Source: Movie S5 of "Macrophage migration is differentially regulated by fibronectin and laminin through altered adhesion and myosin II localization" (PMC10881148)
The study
The authors plate mouse bone marrow-derived macrophages on glass coated with different extracellular matrix proteins, mainly fibronectin and laminin 111, film them moving at random, and measure speed, directional persistence and cell shape.

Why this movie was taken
It belongs to the experiments in which both proteins are coated together in different proportions. The cells are functionally wild-type and no inhibitor is added. Three separate fields are shown side by side: left, 10 µg/ml fibronectin + 10 µg/ml laminin; middle, 10 µg/ml fibronectin + 30 µg/ml laminin; right, 30 µg/ml fibronectin + 10 µg/ml laminin. The images are greyscale transmitted light (relief contrast, 20x objective), with no fluorescent marker displayed. The methods give one image every 10 min for at least 16 h; no clock is printed. The scale bar in each panel appears to read 100 µm.

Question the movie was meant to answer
How do macrophages move, and what shapes do they take, on surfaces carrying both proteins, and does this differ between the three mixtures?

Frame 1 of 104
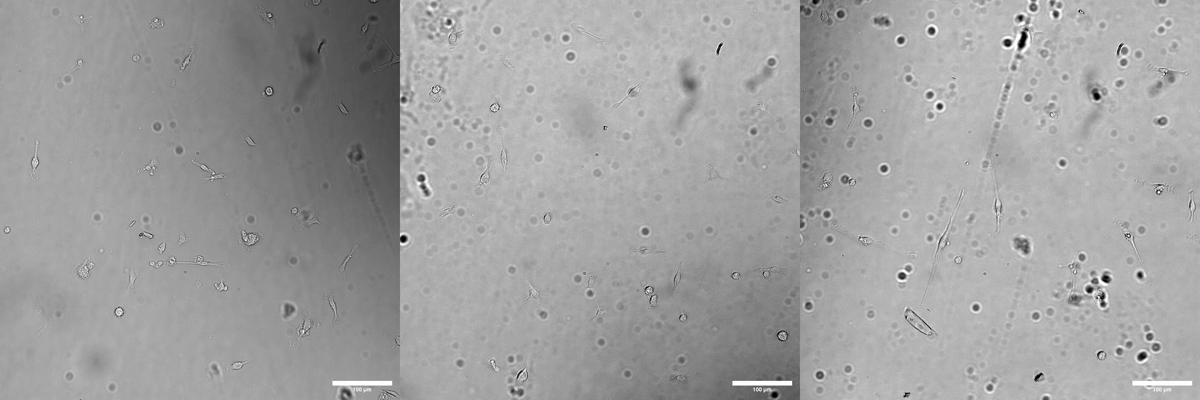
These are bone marrow-derived macrophages, crawling phagocytes that here have no directional cue, so any path they take must come from their own polarity and their grip on the coating. In macrophages generally, Arp2/3-driven actin assembly pushes out a lamellipodium, integrins anchor it to the matrix, and myosin II helps pull the rear free. Fibronectin is bound mainly by α5β1 and αv integrins and laminin 111 largely by α6β1, so a mixed coating engages several receptors at once. The experiment asks whether the balance of the two ligands changes how cells move and what shape they hold.

The cells are sparse and many have already attached and polarised on all three mixtures, with spindle-shaped bodies beside small round ones, which are probably weakly spread. In the fibronectin-rich field, some macrophages are strikingly bipolar: one extends thin processes from both ends of a compact body, roughly 150 µm tip to tip, and its neighbour is drawn out even further. Opposed protrusions, or a rear that has not yet released, could both give this shape. The blurred dark discs lie out of focus and should not be counted as rounded adherent cells. A single frame cannot yet show speed, direction or a difference between mixtures.

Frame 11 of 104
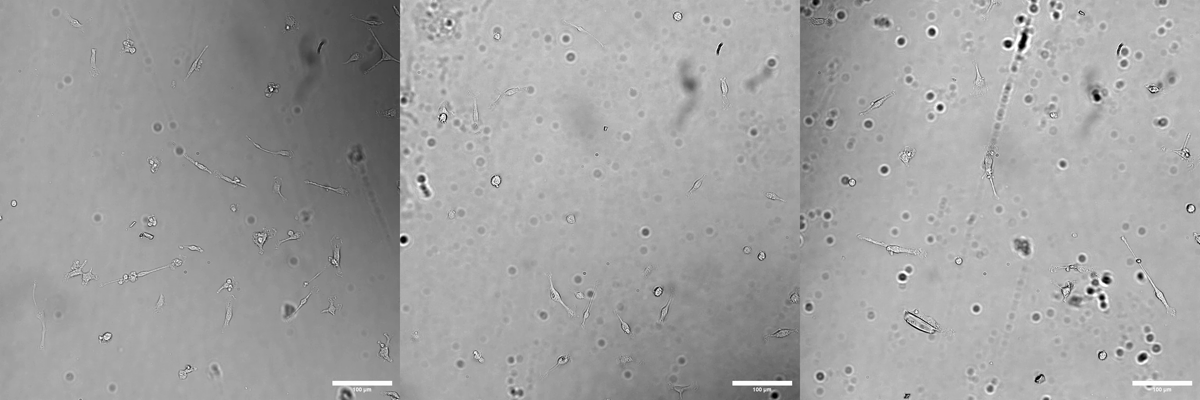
The macrophages are now clearly migrating, and on the fibronectin-rich mixture one has taken hold of an object. The longest bipolar cell, whose lower process pointed at a stiff lens-shaped fragment, crawls along that process. Its ruffled front reaches the fragment after about 40 min; the tail then retracts, and the cell ends spread along one side, probably attempting phagocytosis of something far too large for it.

The cell nearest that field's edge already had a long process pointing away from its body. The body advances in that direction, roughly 115 µm over about 90 min and mostly in the middle of the interval, drawing out a thin tail that is only now shortening. Body translocation thus outpaced rear release, probably because tail adhesions held against myosin II contraction. The bipolar cell beside the fibre-like line retracts its lower process, climbs about 100 µm, then reverses, so its polarity is not fixed; the line may guide it.

On the equal mixture, a macrophage rounds up and becomes two touching round cells, which later look irregular again. This is probably a division, so not every round cell is weakly spread, as I first suggested.

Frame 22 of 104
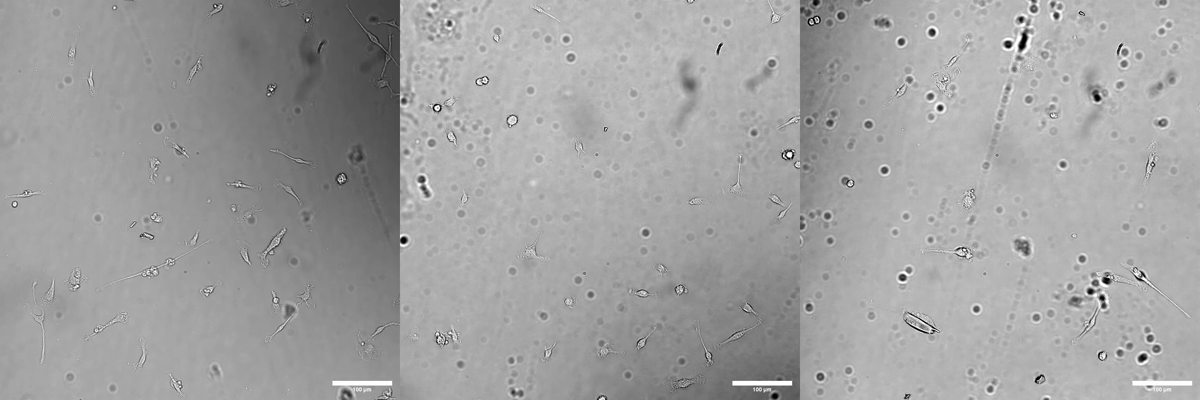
Macrophages on the fibronectin-rich mixture keep swapping which end leads. The edge cell's tail shortens for most of the interval. A broad protrusion then appears near its tip, and the body moves back that way over roughly the last 20 min, leaving the process at its opposite end as the new tail. I treated that tail as a rear failing to release, but it evidently kept enough adhesion and actin machinery to become a front. A neighbour stretches to about 165 µm between opposed processes while its body barely moves, then withdraws one and shifts the other way. This looks like two competing fronts, with Rac-driven actin assembly probably winning at one end and RhoA–myosin II contraction at the other.

On the laminin-rich mixture, two round cells each become a touching pair, probably divisions; the first pair loses its rounded form within about 50 min. Another stays round while shifting slowly, perhaps loosely attached. Elongated cells occur on all three mixtures, so no ranking is possible yet.

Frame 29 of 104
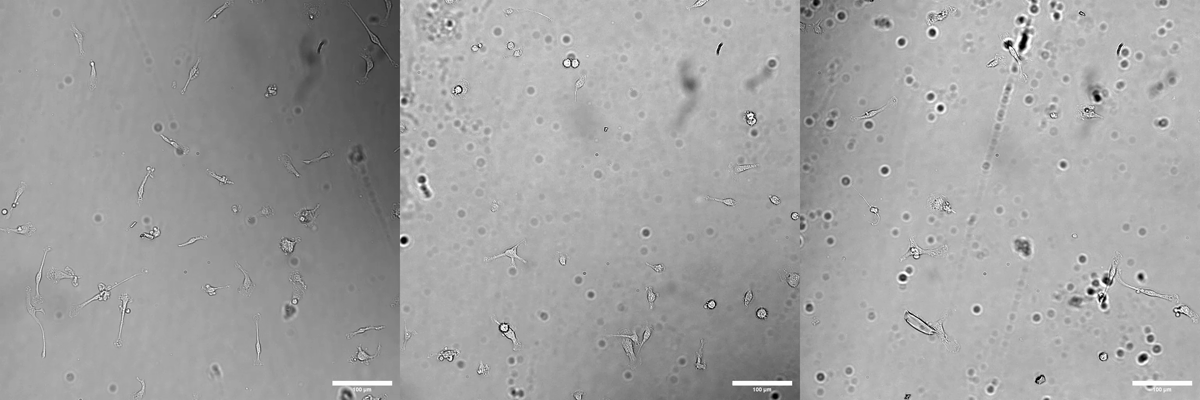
Macrophages on the laminin-rich mixture are both dividing and crawling. The round cell I described as perhaps loosely attached becomes two touching round cells of similar size, so it was probably rounding for mitosis. It also shifted about 80 µm in one 10 min step while round, which suggests weak adhesion and passive drift or rolling; automated tracking would count that as migration. The earlier pair has meanwhile become irregular, as expected if daughters rebuild adhesions.

A small macrophage nearby crawls about 100 µm nearly straight in a nominal 70 min, around 1.5 µm/min. It alternates between a compact shape and an elongated one with a tail, probably as rear adhesions hold and then release to myosin II contraction, yet its front persists. By contrast, a cell on the fibronectin-rich mixture stretches to about 100 µm, then becomes compact within 10 min.

Next to the laminin-rich field's edge, an irregular macrophage stays against a dark-rimmed round body, possibly carrying or engulfing it. Single tracks still cannot rank the mixtures.

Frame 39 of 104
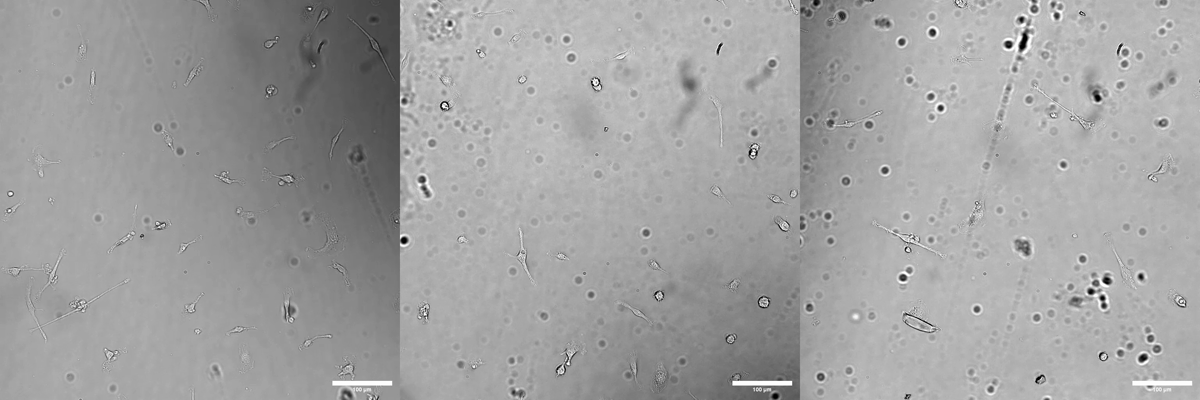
Macrophages on the laminin-rich mixture now show the same stretch-and-release cycle seen on fibronectin. One stretches to about 115 µm, and its broad front keeps inching forward at roughly 1 µm/min while its thin tail stays anchored. Within about 20 min, the tail shortens abruptly and the cell becomes a compact fan, probably as rear adhesions give way to myosin II tension. The cell then broadens sideways and by the end points in a new direction with a fresh long tail. Losing the tail may free it to repolarise, so persistence seems to last only as long as one front dominates.

Nearby, the earlier touching pair flattens into spindle shapes, supporting division followed by renewed adhesion. More round pairs appear, probably dividing, though cell contact or re-rounding remains possible. A single round cell also flattens.

On the fibronectin-rich mixture, a bipolar macrophage about 130 µm long hardly translocates in the last 50 min, as expected if opposed ends balance. On the equal mixture, what appears to be one macrophage studded with small round bodies holds two opposed processes spanning about 220 µm, the longest shape so far. Long shapes are thus not exclusive to any mixture.

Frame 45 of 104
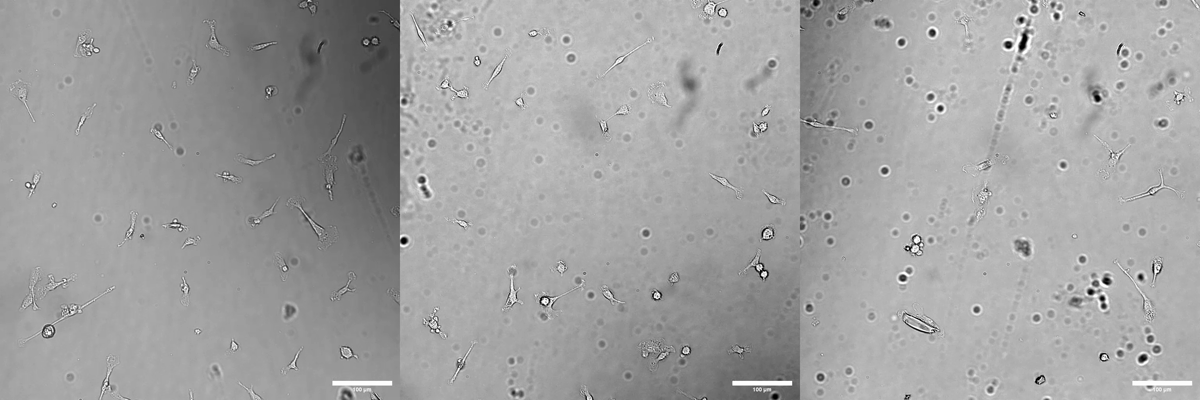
Macrophages are entering and leaving division on all three mixtures, and each division interrupts crawling. The 130 µm bipolar cell on the fibronectin-rich mixture loses both processes and becomes round within 10 min, then forms a touching round pair about 20 min later. I explained its standstill by balanced opposed ends, but it may partly have been preparing for mitosis. In other cells, mitotic rounding combines loss of integrin adhesions (PMC9106588) with RhoA-driven stiffening of the cortex (PMC3763371), which probably applies here.

On the laminin-rich mixture, a round cell becomes a pair within one step and stays rounded. A second pair, already touching when the interval began, shifts about 65 µm while rounded, probably drifting on weak adhesions. Then, within 10 min, it opens into two polarised cells joined by a thin strand that could be a tail or a remnant of the division bridge. An elongated cell nearby goes from stretched to round in 10-20 min, possibly entering mitosis itself. A round cell on the equal mixture also becomes a pair, still rounded at the end. Rounding therefore is not a sign of either ligand, and pauses around division would lower measured speed, whereas drifting pairs would raise it.

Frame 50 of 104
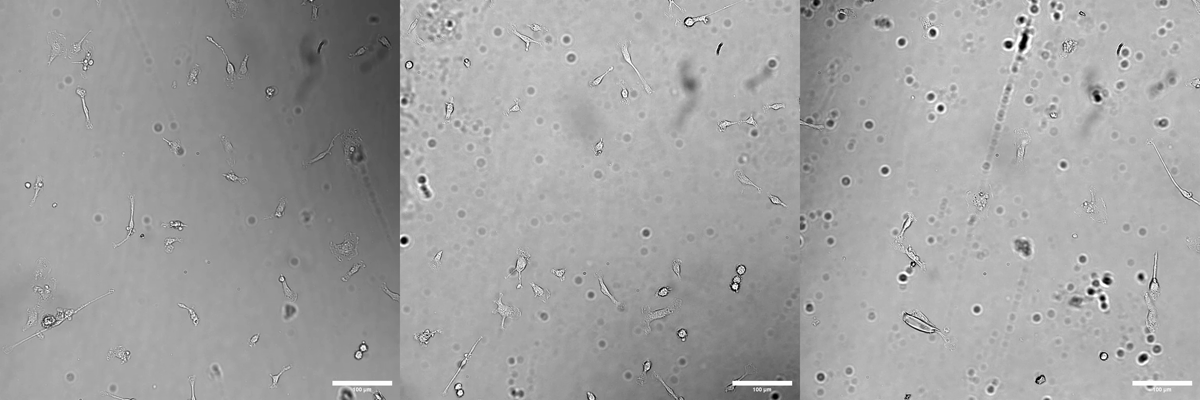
Post-division recovery looks quick on the fibronectin-rich mixture. The rounded pair that came from the bipolar cell flattens within 10 min, and about 30 min later the probable daughters are elongated cells pointing different ways, one with a small dark body still at its side. Each daughter thus seems to rebuild integrin adhesions and set up its own front, probably as mitotic cortical tension falls and Rac–Arp2/3 protrusion resumes. On the equal mixture, a rounded cell becomes a pair in about 30 min.

On the laminin-rich mixture, a large round macrophage apparently flattens into a thin sheet within 10 min without visibly splitting, then elongates and leaves the field. If this is the same cell, rounding was not mitotic. Nearby, an elongated macrophage touching a round pair rounds up too; all three end round, though one briefly sends out a protrusion. Two other cells, already separate, become a touching round pair and then extend apart, joined by a strand. A touching pair alone is therefore weaker evidence of division than I treated it.

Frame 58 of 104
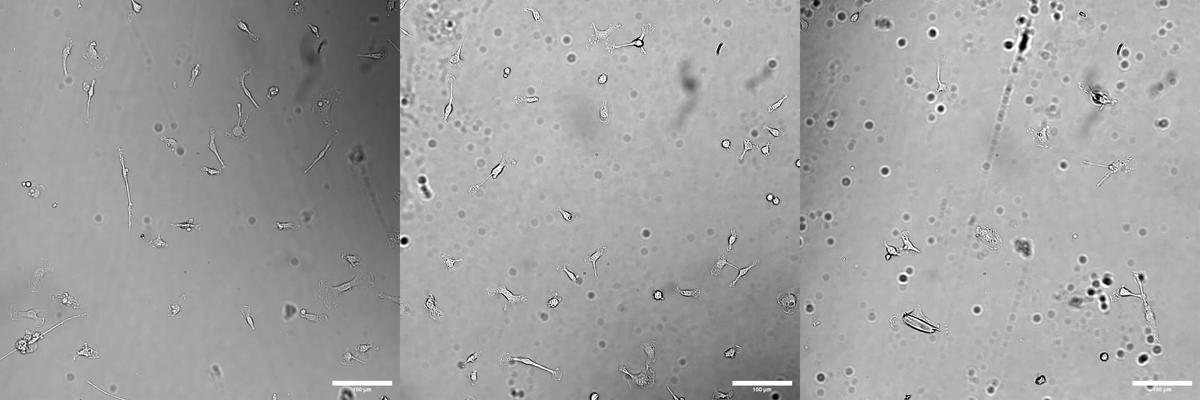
One macrophage on the laminin-rich mixture goes through what is very probably a complete division in isolation. It is a spindle, turns compact and then round, and within about 30 min of rounding becomes two small touching cells. No other cell approaches, so this pair is much firmer evidence than a pair of uncertain origin.

The neighbouring round trio behaves differently. Its members flatten one after another, until three polarised cells are spread there, two of them joined by a strand. Only three cells are visible before and after, so the elongated cell that had joined the pair probably rounded without dividing. Staggered flattening suggests that each cell rebuilds adhesions on its own schedule.

On the fibronectin-rich mixture, the probable daughters cross, lie parallel, separate and become compact, then re-extend, staying close throughout: vigorous protrusion with little net travel. On the equal mixture, a macrophage stretches to about 145 µm, its body apparently advancing while the tail holds. Long anchored tails thus occur on all three coatings.

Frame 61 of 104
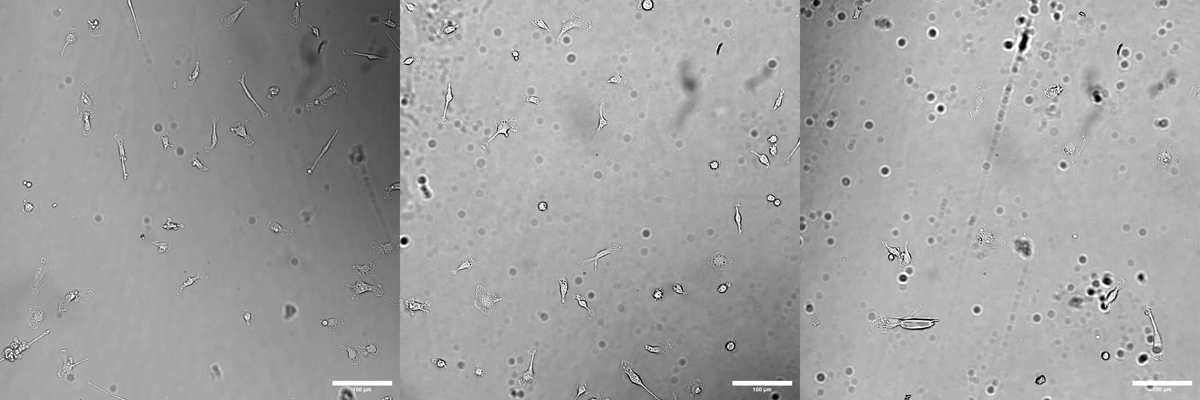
On the fibronectin-rich mixture, the macrophage on the lens-shaped fragment begins to turn it. The fragment swings about 25° in one 10 min step, just as the cell pushes a ruffled protrusion out past one end, so protrusion and adhesion there probably lever it round. Nearby, a stretched bipolar cell resolves toward one end and becomes compact.

Macrophages on the laminin-rich mixture can rebuild the tail without losing course. One with a broad ruffled front pulls in its tail within 10 min, extends a new one at a different angle, then swings that axis back, yet its body advances about 70 µm in 30 min, roughly 2 µm/min. I suggested tail loss frees a cell to change direction; here the front probably stayed dominant. A spindle nearby sends out a thin process, and 10 min later a round cell sits where its tip was. Probably the anchored process hauled the body in before the cell rounded. Another single round cell spreads opposed protrusions, keeps one and moves off.

On the equal mixture, the long-tailed macrophage shortens from about 140 to 70 µm over 30 min while its leading end barely advances, so rear release here is gradual rather than a snap.

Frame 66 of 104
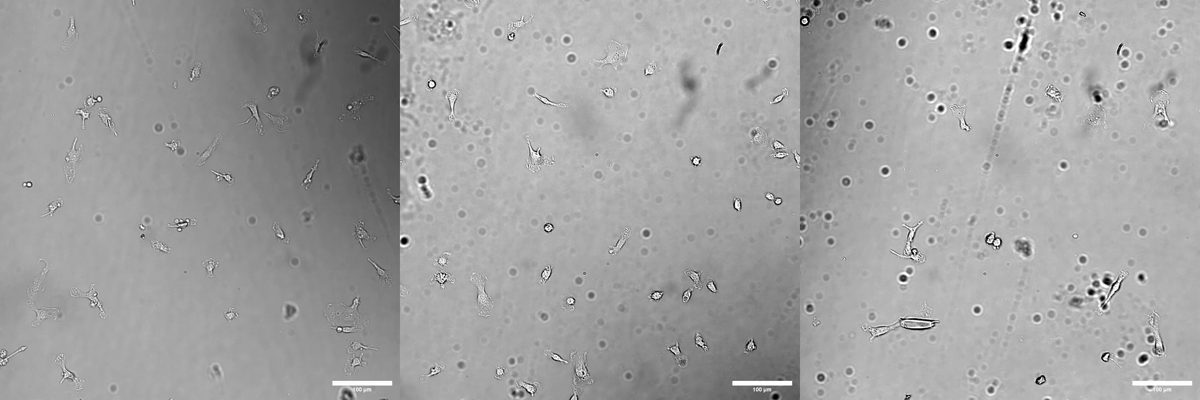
A macrophage on the fibronectin-rich mixture very probably divides, and this time it starts from a fully spread state. The cell is a thin sheet about 60 µm across, then a sphere with small surface bulges, probably blebs, within one image step. About 20 min later it elongates and pinches, and by the end it is two touching cells. No other cell approaches. Even on abundant fibronectin, the mitotic programme can apparently dismantle spread adhesions within about 10 min, while a contractile actomyosin ring probably drives the pinching.

A compact macrophage nearby crawls away from an anchored tail until it spans about 90 µm, then shortens in one step and ends close to where it began. Here the front, rather than the tail, gave way to myosin II tension, so stretch-and-release does not guarantee progress. Another macrophage advances roughly 50 µm, then its tail end broadens into a forked protrusion and the cell draws back toward it.

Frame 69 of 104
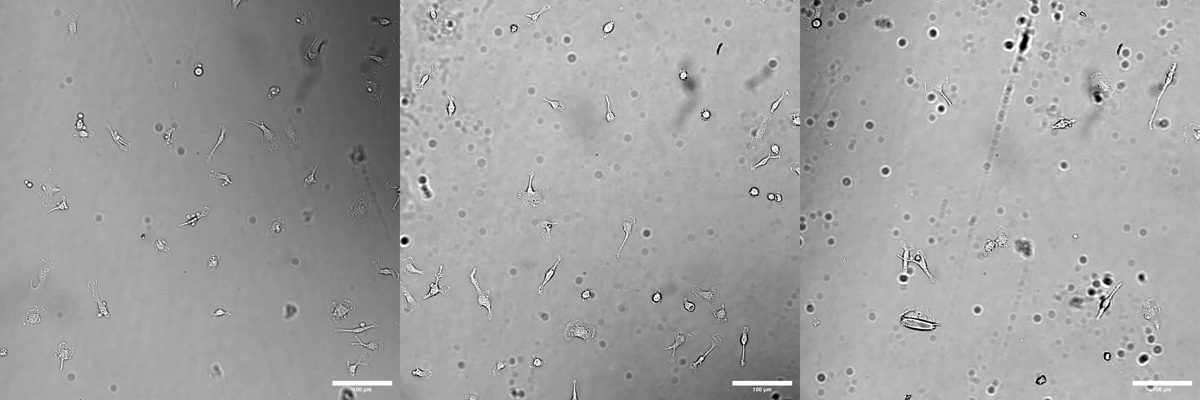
On the fibronectin-rich mixture, the probable daughters of the spread-state division are re-adhering. They stay rounded and touching for the first 10 min, then one flattens into a thin, ruffled sheet. Its sibling spreads about 10 min later, while the first pushes a broad protrusion away from the contact. This strengthens the case for division and again shows siblings rebuilding adhesions on separate schedules, probably as cortical tension falls and Rac–Arp2/3 protrusion resumes.

Nearby, a macrophage moves its body quickly toward its broad front, while the tail tip stays fixed for about 20 min. The tip then jumps forward about 45 µm within one step, as expected if rear adhesions fail under myosin II tension. Another cell instead stretches to about 110 µm without releasing.

On the laminin-rich mixture, a long-tailed macrophage advances, loses its tail within 10 min and becomes a broad fan, so this cycle operates on both coatings. On the equal mixture, one cell rounds up within 20 min, possibly entering mitosis.

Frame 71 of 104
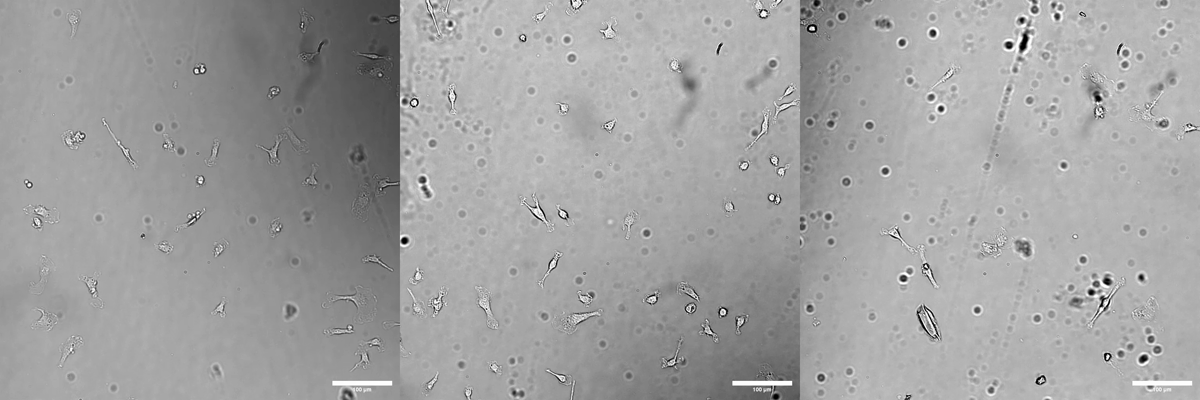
A macrophage on the fibronectin-rich mixture turns a stiff fragment further. The lens-shaped object it has clung to since the first hours, about 65-70 µm long, swings through roughly 50° in 20 min without changing length, with a thin, ruffled sheet visible along one side until the last step. A piece this large cannot readily be engulfed, so the cell is probably gripping it in frustrated phagocytosis while actin and myosin II forces turn it. The cell was seen to crawl onto an object already lying there, so a stiffly folded cell is ruled out.

In the pair just above, one macrophage crawls away behind a broad front, its tail still reaching its partner, which carries a small dark body and extends a process back. The cell that stayed stretched at 110 µm now shortens in one step, builds a broad sheet at its formerly thin end and shifts that way: another reversal.

On the laminin-rich mixture, the tailless fan narrows and regrows a tail, completing the cycle. On the equal mixture, a round cell becomes a similar-sized touching pair, probably by division, while an elongated cell rounds within 10 min.

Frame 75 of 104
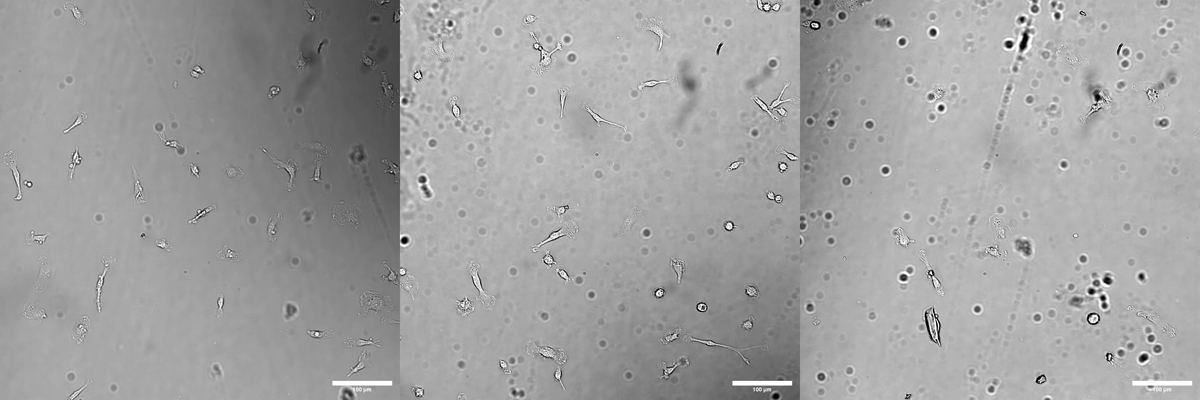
Macrophages on the fibronectin-rich mixture show that one cell can reverse course more than once around a contact. The macrophage I described as crawling away instead returns to its partner, lies against it by a nominal 20 min, then backs off as a compact, ruffled cell, leaving a clear gap. The meeting is brief, so contact repulsion is possible, though spontaneous repolarisation would look the same. The partner keeps its small dark body throughout, even when compact, so the particle is probably firmly bound or partly engulfed. The partner then re-extends both ends.

Beside the debris cluster, a roughly 110 µm macrophage holds its stretch for one step, then collapses to a round body within 10 min. It settles near its lower tip, briefly with a short tail, and stays round for 20 min. This is probably mitotic entry, but no split is visible yet.

The lens-shaped object turns only slightly further while small bulges appear at its sides, supporting a living cell attached to it. On the laminin-rich mixture, a stretched cell rounds in one step and appears to re-spread about 20 min later, too quickly to assume division.

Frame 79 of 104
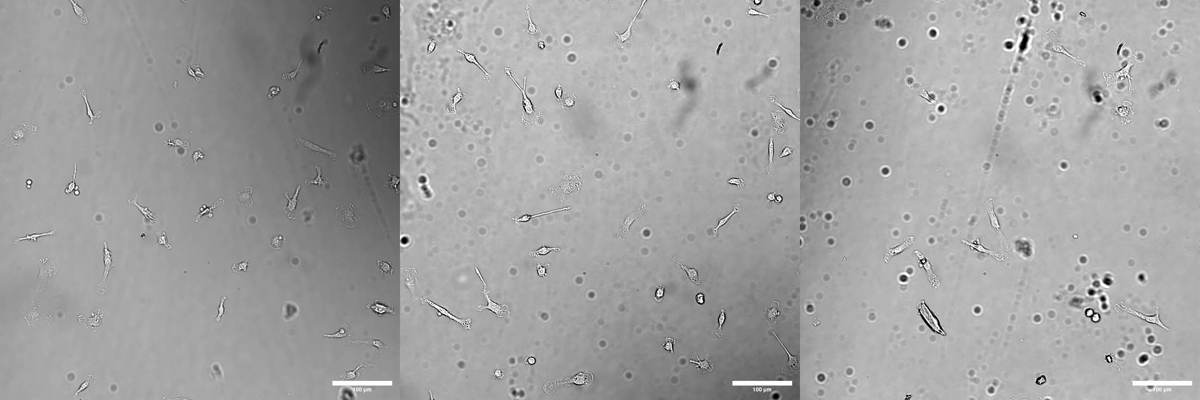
The macrophage beside the debris cluster on the fibronectin-rich mixture very probably completes division, supporting the earlier mitotic reading. The round cell elongates within 10 min, and by 20 min two similar round cells touch where it sat, still unspread at 30 min. An actomyosin ring presumably separates them. The lens-shaped object swings back by about 20°, so the attached cell can turn it either way.

On the laminin-rich mixture, one macrophage advances about 50 µm in the last 20 min, roughly 2.5 µm/min. Its tail tip stays anchored for the first half of that run, then shortens only slightly, leaving the cell about 95 µm long. A neighbour's broad sheet overlaps this tail, yet the neighbour crawls past it about 60 µm, losing its own tail in the last step. Contact therefore need not make a macrophage recoil, which weakens contact repulsion as a general rule. Just above, two spindles both become compact within 10 min, each near its upper end, probably by myosin II contraction after adhesions released.

